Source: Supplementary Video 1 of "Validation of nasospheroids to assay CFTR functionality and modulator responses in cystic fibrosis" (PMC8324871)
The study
The authors grow nasospheroids, 3D cultures of human nasal epithelial cells collected by curettage from healthy volunteers and cystic fibrosis patients. They use live imaging of spheroid area to assay the CFTR chloride channel and its response to drugs, and they embed the spheroids in Matrigel to hold them still.

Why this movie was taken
It is part of the basic description of the cultures under two embedding conditions. It shows one wild-type (healthy donor) nasospheroid under condition 1: grown in suspension, then embedded in Matrigel the day before live imaging. A companion movie shows condition 2, embedded from the start. No drug or stimulus is mentioned for this movie. Single greyscale panel, apparently transmitted light with no fluorescent marker (the caption does not name the channel). One z-plane on a confocal microscope, one image per second for up to one minute; the file has 48 frames, played at 7 frames per second. No clock is printed. Scale bar 20 µm.

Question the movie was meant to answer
Are cilia visible on a spheroid kept under this condition, and if so, where are they and do they move?

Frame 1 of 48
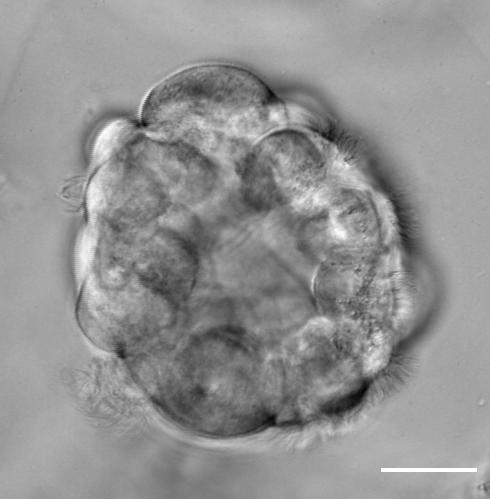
This nasospheroid is a hollow-looking ball of human nasal epithelium, roughly 75 µm across, with plump cells packed around a smoother centre that is probably a lumen, though a single optical plane cannot prove it. Nasal epithelium normally combines multiciliated, secretory and basal cells. Multiciliated cells carry many motile cilia on their apical face, where dynein motors slide the axonemal microtubules to drive beating and move mucus. CFTR also sits in the apical membrane of airway cells, passing chloride and bicarbonate so that water follows, which is why the direction the apical face points matters for a swelling assay.

Here several cells project cilia outward into the surroundings as short, dense brushes about 5 µm long that line much of one flank. At least these cells therefore have their apical side facing out, a day after embedding in Matrigel. A broader tangle of fibres sits on the opposite lower edge; it could be matted cilia, mucus or shed material, and one frame cannot tell. Smooth, domed cells show no cilia in this plane and may be secretory or immature. Granules crowd the cytoplasm beneath the ciliated flank; their identity is unknown without markers.

One frame cannot show beating. Nasal cilia typically beat about 8–25 times per second at body temperature (PMC7312665), so images one second apart can reveal changing cilia positions but not the frequency or stroke.

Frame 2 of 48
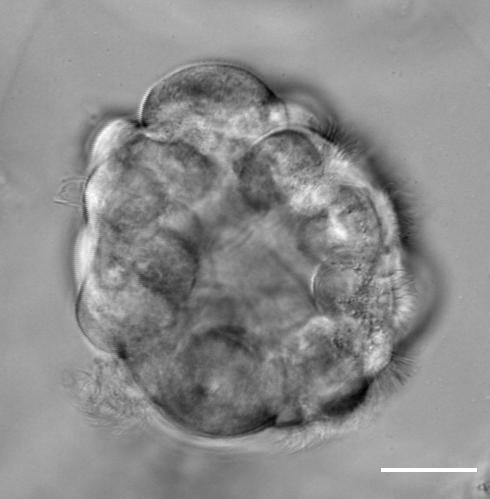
The cilia are moving while the cells that carry them stay put. Within about a second, the brush on the lower part of the ciliated flank goes from a blurred fringe to a distinct fan. On the opposite side, a small group of looped, hair-like projections, not mentioned before, has spread and reaches slightly further out. Cell outlines and the cytoplasmic granules hold their positions, so drift of the whole spheroid cannot explain this. The tangle on the lower edge keeps its pattern too, so nothing yet identifies it as beating cilia. Dynein-driven bending is the likely cause in the moving groups, though two images cannot separate active beating from passive bending in moving fluid.

The spheroid does not visibly rotate. Matrigel may be resisting the cilia's thrust while leaving them room to move, but this alone does not show it: among healthy nasal spheroids made from brushings, large ones often spin and smaller ones beat without rotating (PMC5364668). The blurred bands over the centre change no more than the cell bodies do, so they give no sign of cilia beating in the probable lumen.

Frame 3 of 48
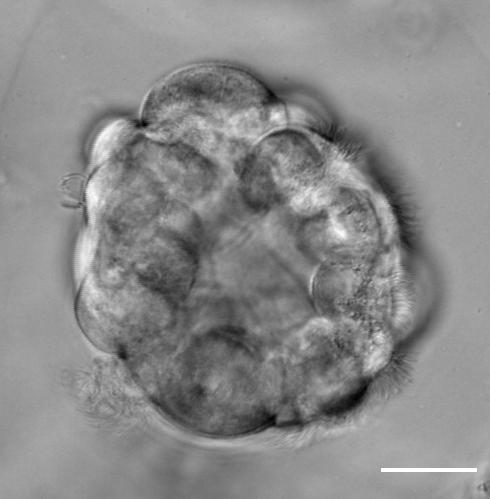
The cilia are moving back and forth, which makes active beating more likely than passive bending. The sparse, hair-like projections that had spread outward are now curled into hooks closer to their cell. On the opposite flank, the lower fan goes from long, splayed cilia to a more compact, curved brush, and cilia higher up stand out more distinctly from the surface. One steady current would not readily account for a reversal in one group and different changes in others, although flow driven by neighbouring cilia could still bend some of them.

Fluid is moving as well: a blurred, out-of-focus particle outside the upper ciliated flank travels about 4 µm within a second, so part of the surroundings is liquid rather than firm gel.

Each multiciliated cell probably runs its own dynein-driven cycle, but one image per second cannot show whether patches are coordinated. If each image is scanned line by line, cilia can also move during the scan, so their exact shapes are unreliable. The cell bodies, granules and central space show no visible swelling.

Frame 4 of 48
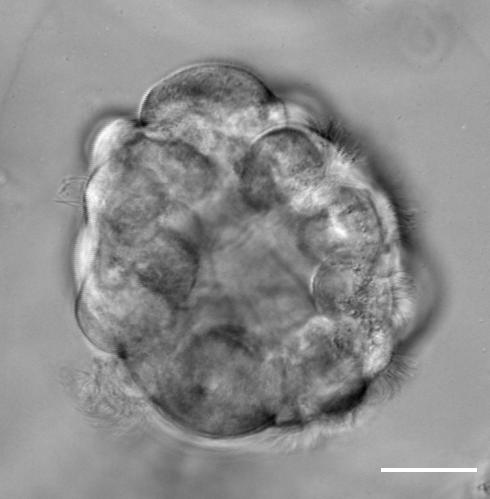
Individual cilia keep changing shape over an anchored epithelium, and patches on the same spheroid do not all change in the same way. The sparse projections that were hooked near their cell now extend further outward as flatter, tapering strands, so this group has spread, curled and spread again. On the opposite flank, the lower fan has lost its dense brush for sparser, separate cilia, while those just above it stand out more clearly. Repeated reversal fits dynein-driven beating, but sampling at one image per second may catch cilia at arbitrary phases, so these differences do not prove poor coordination.

The out-of-focus particle beside the upper flank moves another 4 µm or so in the same direction, which makes a steady current more likely than a single drifting jolt. The epithelium does not go with it: cell outlines and the central space show no net rotation or swelling.

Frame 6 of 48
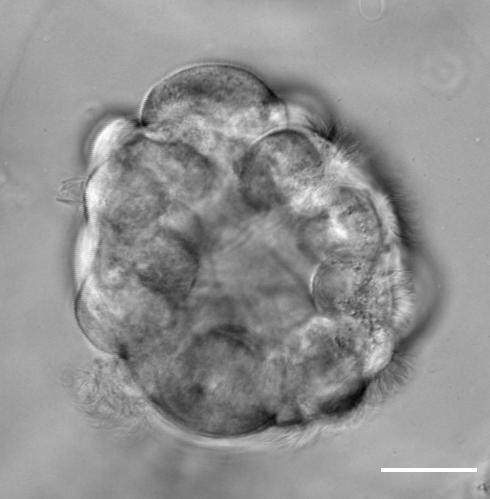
The cilia keep cycling, and the fluid beside the spheroid keeps streaming. The sparse projections curl into hooks against their cell, then extend a second later to almost the same outstretched pose as before. On the opposite flank, the lower fan fills back out from sparse, separate cilia into a dense, splayed array. Returning to earlier shapes is what a repeating dynein-driven beat would give.

The out-of-focus particle outside the upper ciliated flank drifts steadily in one direction, roughly parallel to it, at about 4 µm/s, while other debris and the cell bodies stay fixed. The cilia may be driving this current, though thermal convection could also do so. Because the particle drifts one way while the sparse projections reverse, simple passive bending by that current is less likely, although flow close to the cilia could differ.

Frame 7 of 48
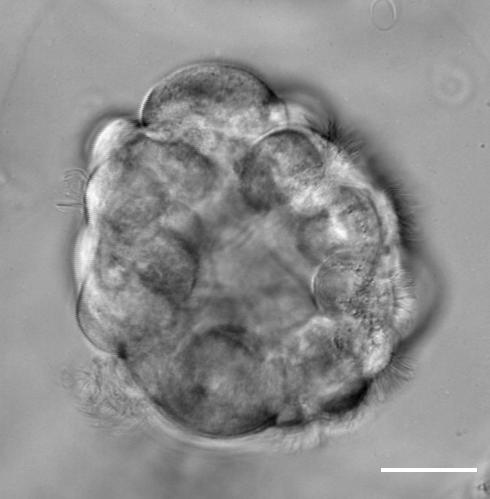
Cilia along the underside, next to the lower fan, now show a clear change of posture. A second ago they lay swept along the surface as a slanted sheet; now they stand out from it as shorter, compact tufts. This extends the outward-facing ciliated surface beyond the flank. The neighbouring fan opens into straighter, more separate cilia.

In the sparse group on the opposite side, some projections hook back while at least one stays straight and outstretched. Cilia within this small cluster are therefore not all at the same phase, which could reflect a travelling offset between neighbours, uneven beating or simply the moment each was scanned. A uniform current would be unlikely to bend such close neighbours so differently, so this again favours dynein-driven beating.

Out-of-focus particles keep drifting along the upper ciliated flank at roughly 3 µm/s, so the flow persists, its source still unproven. The cell bodies and central space hold still, with no visible swelling.

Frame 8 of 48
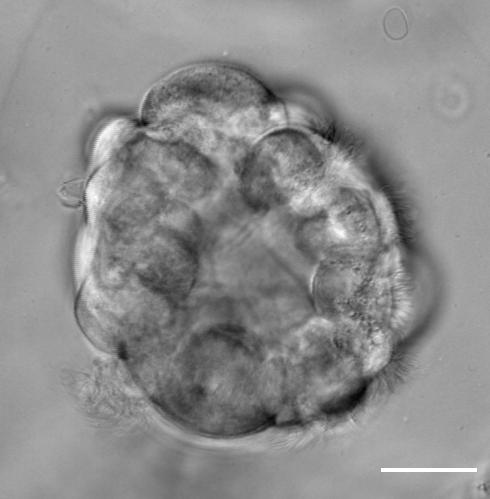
Cilia on the underside swing back within about a second: the compact tufts that stood out from the surface are again slanted strands lying along it, close to their posture two seconds ago. This patch therefore alternates between poses like the others, as expected of a repeating dynein-driven beat, though one image per second cannot tell the power stroke from the recovery stroke.

In the sparse group on the opposite side, the outstretched and hooked projections now curve toward one another, their tips converging into a pointed loop. Cilia at mid-flank stand out as a clearer comb on the cell packed with granules, and the lower fan becomes denser and finer.

An oval body, perhaps a detached cell or vesicle, drifts past the upper ciliated flank at about 3 µm/s, alongside the out-of-focus particle. The flow thus carries objects several micrometres across, so that region is fluid. The epithelium stays anchored, with no visible swelling.

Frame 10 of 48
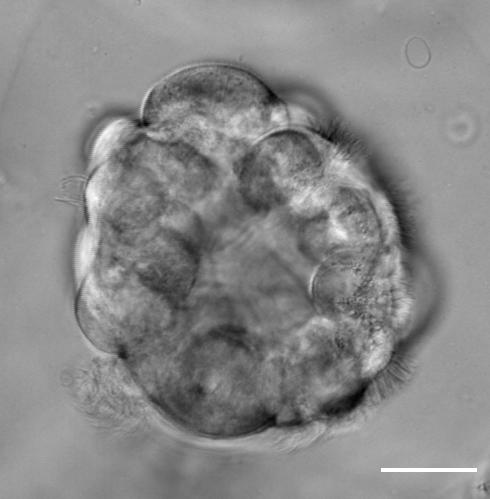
The sparse cilia on the far side unfold from their pointed loop. A second later one is hooked and a neighbour is straight, and by the next second two are extended nearly parallel while another still arches beside them. Cilia rooted close together thus keep adopting different bends, which again favours individual dynein-driven cycles. The lower fan goes from a finely splayed brush to straighter, distinctly separated cilia leaning along the surface, while those beneath the spheroid still lie in a slanted sheet.

The oval body travels about 4 µm/s past the upper ciliated flank, and the out-of-focus particle ahead of it about 3 µm/s on a steeper path that follows the spheroid's curve. Streamlines bending around the tissue would fit flow driven by the outward-facing cilia, but an outside current would also bend around an anchored ball, so the source remains open. The cell bodies and the probable lumen keep their size and position.

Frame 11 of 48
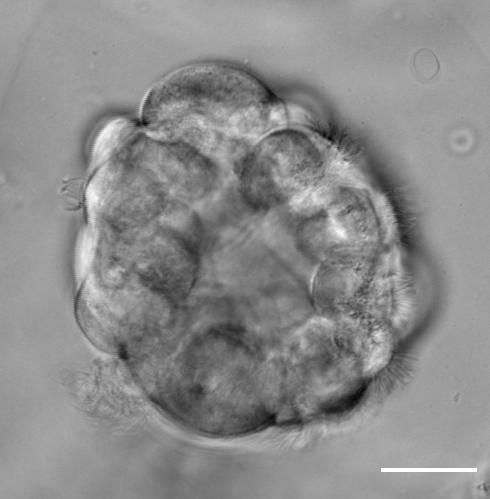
Cilia on both sides of the spheroid change posture again while the epithelium beneath stays anchored, so the outward-facing ciliated cells are still active. The sparse cilia on the far side, two of them extended nearly parallel a second ago, are curled into hooks close to their cell, as they have been several times before. The lower fan swings the other way: its straight cilia, which leaned along the surface, now radiate outward as a wide spray. Cilia at mid-flank also show up as a finer, longer fringe. One group folding while another opens fits separate dynein-driven cycles, though their true phase relationship is lost at one image per second.

The oval body and the out-of-focus particle still travel past the upper flank, at roughly 3 and 2.5 µm/s, slightly slower than before. So small a difference need not mean weaker ciliary pumping. The probable lumen shows no change beyond that of the cells around it, which hold their outlines without visible swelling.

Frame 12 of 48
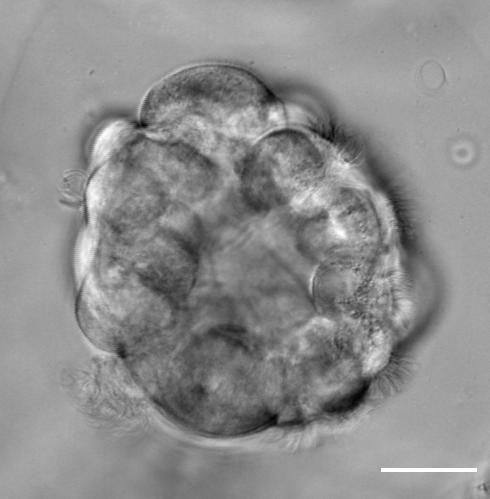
The outward-facing cilia continue their bending cycles. The sparse cilia on the far side, hooked a second ago, now curl into a nearly closed loop with a few strands trailing below it. Cilia in the lower fan, which radiated fairly straight, now arch along their length, and the slanted strands beneath the spheroid gather into shorter, more upright tufts. Those on the upper flank also bend into hooks. Curvature along the shafts fits dynein sliding the microtubules, though flow can also bend a cilium.

Inside the spheroid nothing comparable happens. Two dark, arched bands over the inner edge of the lowest cell keep their shape from one image to the next, which fits a fold or cell border better than beating cilia. Cilia lining the lumen above or below this plane are not excluded.

The oval body and its neighbouring particle continue along the flank at about 2.5 µm/s, slower again. They may be crossing into weaker flow, so this need not mean weaker beating. There is no visible swelling.

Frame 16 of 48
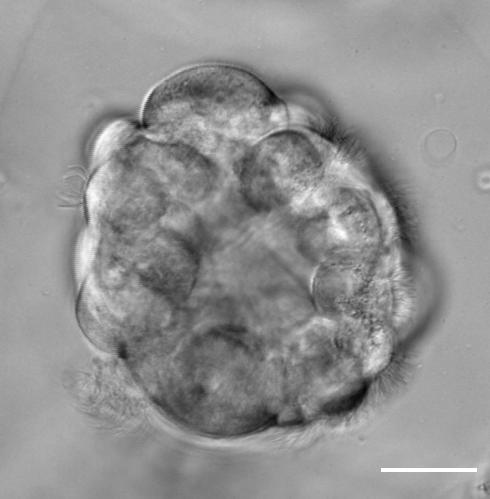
The outward-facing cilia beat on, and the passing particles now give little reason to suspect that ciliary pumping is weakening. The sparse cilia on the far side open from their loop, curl closed again a second later, then re-extend and stay mostly outstretched, some with hooked tips. Repeated opening and closing supports a dynein-driven cycle, but one image per second may catch only some of the strokes. The upper-flank cilia become a finer brush, and those beneath the spheroid return to slanted strands.

The oval body averages about 3.7 µm/s, faster than before, while the out-of-focus particle slows from about 2.5 to 1.5 µm/s as it follows the flank outward. Such opposite changes point to differences in local flow, perhaps with distance or depth, rather than one change in beating.

The whole spheroid trembles by a few tenths of a micrometre, and the domed upper cell shifts back and forth with it. Debris away from the spheroid holds still, so the thrust of its cilia is a likelier cause than instrument jitter. There is no sustained swelling.

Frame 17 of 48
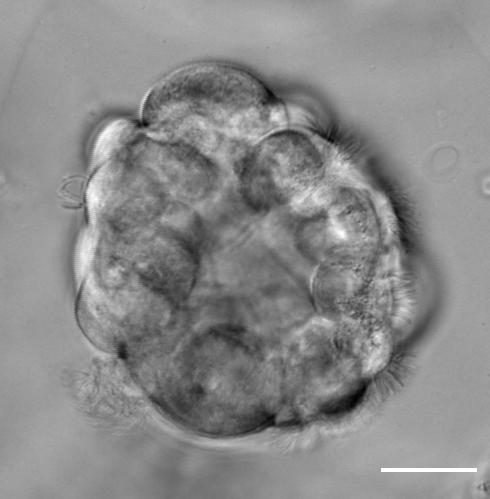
The cilia return to shapes seen earlier, which strengthens the case for a repeating, dynein-driven beat. The sparse cilia on the far side, mostly outstretched a second ago, now converge into a pointed loop much like the one nine seconds earlier. The lower fan opens from a dense brush into distinct, radiating cilia, and those beneath the spheroid gather from slanted strands into more upright tufts.

The domed upper cell's crown lies about 0.3 µm further out than a second ago, a position it also took twice in the first eleven seconds. This is the same trembling that moves the whole spheroid, probably tugged by its cilia, so it is not evidence of CFTR-driven swelling or of any change particular to this cell.

The oval body and the out-of-focus particle still drift at about 3 and 1.5 µm/s, so the external flow persists.

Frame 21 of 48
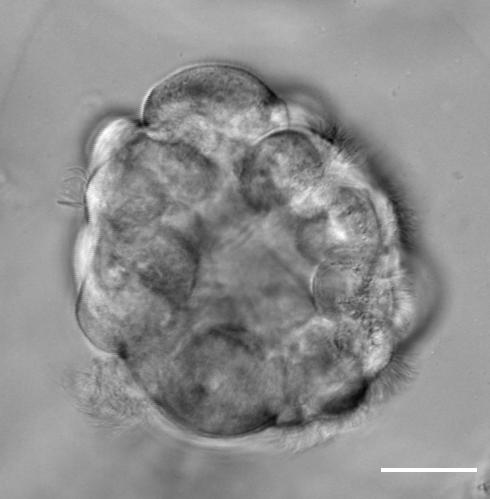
The sparse cilia on the far side change pose at every image here: the pointed loop opens, the cilia extend almost parallel two seconds after it, the loop re-forms a second later, and now some are outstretched again while neighbours above curl into hooks. Returning to the same few poses fits a stereotyped dynein-driven beat, but with a beat several times faster than the imaging, their order here need not be the order within a stroke. The lower fan changes from distinct, radiating cilia to a finer, denser brush.

The oval body fades from view over about three seconds while still drifting at roughly 3 µm/s. It probably left the focal plane, which would mean the current also has a component in depth. A small particle then follows a similar path at a similar speed, so the flow persists, its source still unproven.

The domed upper cell's crown has moved back in by about 0.3 µm, as expected of trembling and not of swelling.

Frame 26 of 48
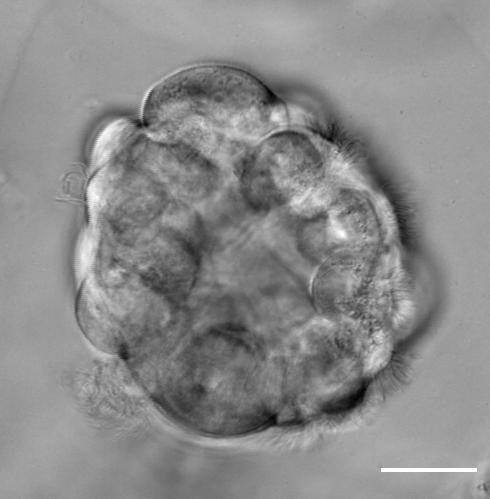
The ciliated cells keep beating with no sign of tiring, about 25 seconds into the recording, so they are probably still supplying their dynein motors with ATP. The sparse cilia on the far side move from outstretched into a pointed loop, curl into a tighter, rounded hook near their cell a second later, and then extend nearly parallel again. Now one stays straight while its neighbours arch into a loop above it, so close neighbours still differ in bend. In the lower fan, the fine, dense brush separates into distinct cilia that now arch along their length.

The current continues too. The small particle that followed the oval body along the upper flank can be traced, faintly, for most of this interval at about 3 µm/s before it fades.

The epithelium around this activity is steady: cell borders, granules and the probable lumen hold their size, and the domed cell's crown moves only within its earlier jitter. That steadiness says little about CFTR, because no stimulus is mentioned and swelling assays in nasal organoids are usually followed for an hour or more (PMC7349680).

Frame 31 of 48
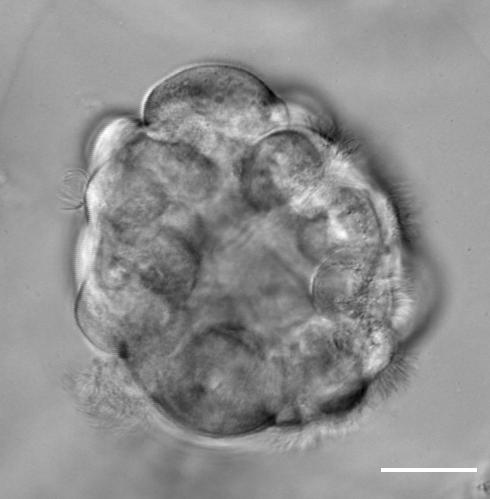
The ciliated cells keep beating, and patches on different sides keep changing independently of one another in these images. The sparse cilia on the far side form a pointed loop, then stretch their lower members outward for several images while the upper ones go from a squared loop to hooks to a knotted curl; at the end the upper ones hook and a lower one kinks near its base. Over the same seconds, the cilia beneath the spheroid gather from slanted strands into compact tufts, sweep back into long slanted strands, and shorten into tufts again.

No pose of the far group is held from one image to the next, so there is no pause. Healthy nasal spheroid cilia typically beat at about 9 Hz (PMC5364668), so several whole strokes probably pass unseen between images, and separate multiciliated cells could differ in frequency without this movie showing it.

The lower fan opens from arched cilia into a radiating comb, then thickens and separates again. A large, strongly blurred ring drifts toward the upper flank, so the fluid there is still moving. The epithelium and probable lumen keep their size, and the spheroid only repeats its small trembling without turning.

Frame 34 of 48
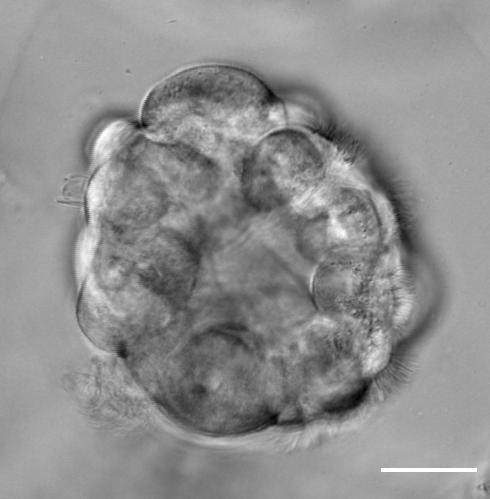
The ciliated cells keep beating. The sparse cilia on the far side curl tightly against their cell, spread outward a second later, and now two lie straight and nearly parallel while others above them bend sharply partway along the shaft. In motile cilia generally, dynein holds the shaft fairly straight in the power stroke and bends it in the recovery stroke, so close neighbours may have been caught in different phases. Scanning the image while cilia move could exaggerate that sharp bend.

The lower fan opens from a dense brush into long, separate cilia. The arched bands over the inner edge of the lowest cell keep their form while these cilia change, so they give no sign of beating inside the spheroid in this plane.

Small particles appear in the fluid around the domed cell, and one faint particle beside the upper flank drifts at about 2.5 to 3 µm/s in the same direction as its predecessors. The current therefore persists, its source still unproven. The epithelium does not visibly swell or turn.

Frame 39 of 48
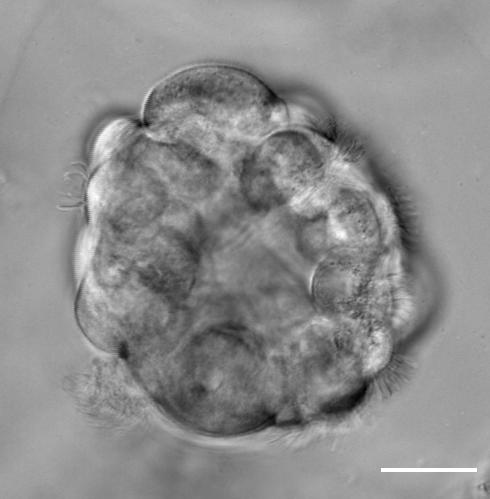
The sparse cilia on the far side keep bending from fixed roots, as expected of cilia anchored to basal bodies in the apical cortex. Over five seconds they go from a straight pair with sharply bent neighbours, through rounded hooks and a pointed loop, to two separate sets: upper cilia curled into hooks and lower ones stretched outward. Their tips move several micrometres while the cell margin beneath stays in place, so the bending lies along the shafts, where dynein acts.

Beneath the spheroid, compact tufts return to slanted strands, and the lower fan gathers into thicker, distinct bundles. These bundles could be cilia momentarily aligned by shared flow, or simply cilia overlapping in this projection.

The faint particle beside the upper flank continues at about 2 µm/s and a larger blurred ring enters behind it, so fluid still moves there. The cells around the probable lumen keep their borders, and their faint changes in cytoplasmic texture are no larger than the flicker between images. The epithelium shows neither swelling nor rotation.

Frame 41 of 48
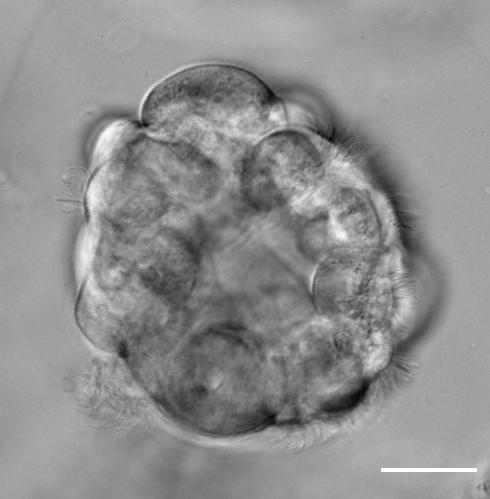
The sparse cilia on the far side pass through another bending sequence. Their upper members, hooked while the lower ones stretched outward, converge with them into a pointed loop within about a second. A second later the upper cilia form a rounder, nearly closed loop, while one below it is straight and outstretched. These poses have all appeared before, so the axonemes probably still run the same dynein-driven cycle some 40 seconds in, with neighbours caught in different bends.

The lower fan's thick bundles give way to finer, curved cilia sweeping outward. Such quick loosening argues against cilia durably stuck together, for example by mucus, and favours momentary alignment or overlap.

Outside the upper flank, the large blurred ring moves toward the cilia at roughly 4 µm/s and a smaller ring enters behind it, so the current is still running. Another faint ring, perhaps an out-of-focus vesicle, appears beyond the domed cell and shows no clear direction yet. The domed cell and the probable lumen keep their positions and size, so there is no evidence of swelling.

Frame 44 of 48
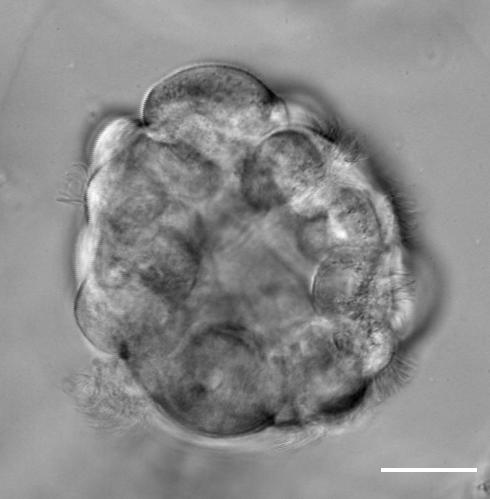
The outward-facing cilia keep beating about 43 seconds in. The sparse cilia on the far side go from a rounded loop above one straight cilium to a squarer loop, then to rounded hooks above kinked lower strands, and finally reopen, with the lower ones stretched straight outward again. The lower fan separates into a clear comb and then bends along its length, while cilia at the upper flank gather from a fine brush into darker, bent tufts. These repeats add little about mechanism, but show that several patches remain active together.

The faint ring beyond the domed cell sharpens into an oval several micrometres long within a second, then fades and is lost over two more, with little sideways travel. It is probably a vesicle or detached cell crossing the focal plane, so fluid motion there may run largely in depth. Sinking or rising under gravity could also explain it. Over the same seconds a small ring beside the upper ciliated flank drifts along it at about 4 µm/s, so the current differs from place to place around the spheroid.

The epithelium and probable lumen do not visibly swell or turn.

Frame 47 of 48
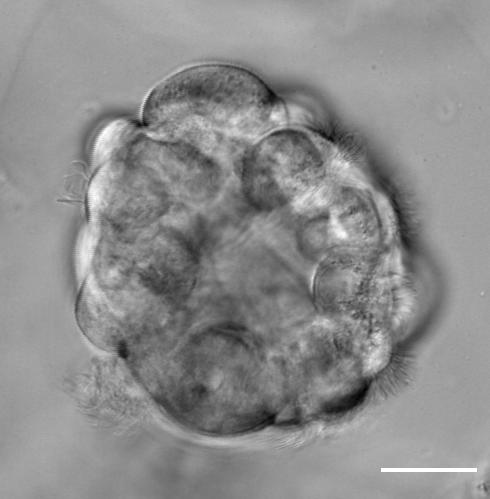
The ciliated cells are still beating about 46 seconds in, with fluid still streaming past them. The sparse cilia on the far side close from a bent, partly outstretched pose into a rounded loop within a second, reopen with their lower members extended, and now nearly repeat their starting arrangement. The lower fan thickens from a separated comb, radiates more openly, then forms a dense, finely splayed brush. Different patches therefore still pass through their own bends, as dynein-driven beating would produce.

A faint ring, perhaps an out-of-focus vesicle, and a smaller speck farther along both appear displaced in nearly the same direction, roughly parallel to the ciliated flank. If these are the same objects throughout, they travelled at about 3.5 to 4 µm/s, close to the earlier particle speeds. That suggests a persistent current, possibly cilia-driven, although an outside flow remains possible.

The cells around the probable lumen show only flicker-sized changes, with no visible swelling or rotation.

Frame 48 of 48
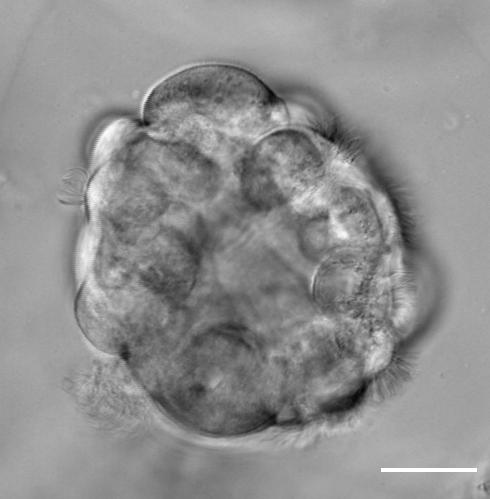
The ciliated cells are still beating in the final image, about 47 seconds in. The upper members of the sparse far-side group stay hooked while the lower ones, straight a second ago, arc gently outward on unmoved roots. The lower fan opens from a dense brush into coarser, separate strands, the cilia beneath the spheroid gather from slanted strands into shorter tufts, and those at the upper flank stand out more distinctly. The faint ring, perhaps a vesicle, moves about 2.5 µm along the flank, so the current persists, its source unproven.

Over the whole movie, this healthy-donor spheroid shows motile cilia facing outward in several patches, with smooth, apparently unciliated cells between them. A blurred spot beside the domed cell, toward the far-side group, also kept changing in place and may be another ciliated patch outside this plane. The tangle at the lower edge hardly changed, so it is probably mucus, shed material or immotile cilia. Repeated, differing bends among neighbours make dynein-driven beating the best explanation, but beat frequency and coordination remain unknown. No beating could be detected in the probable lumen in this plane. The cells hold their borders apart from a small trembling, without visible swelling, which does not test CFTR because no stimulus is mentioned and the recording is short.

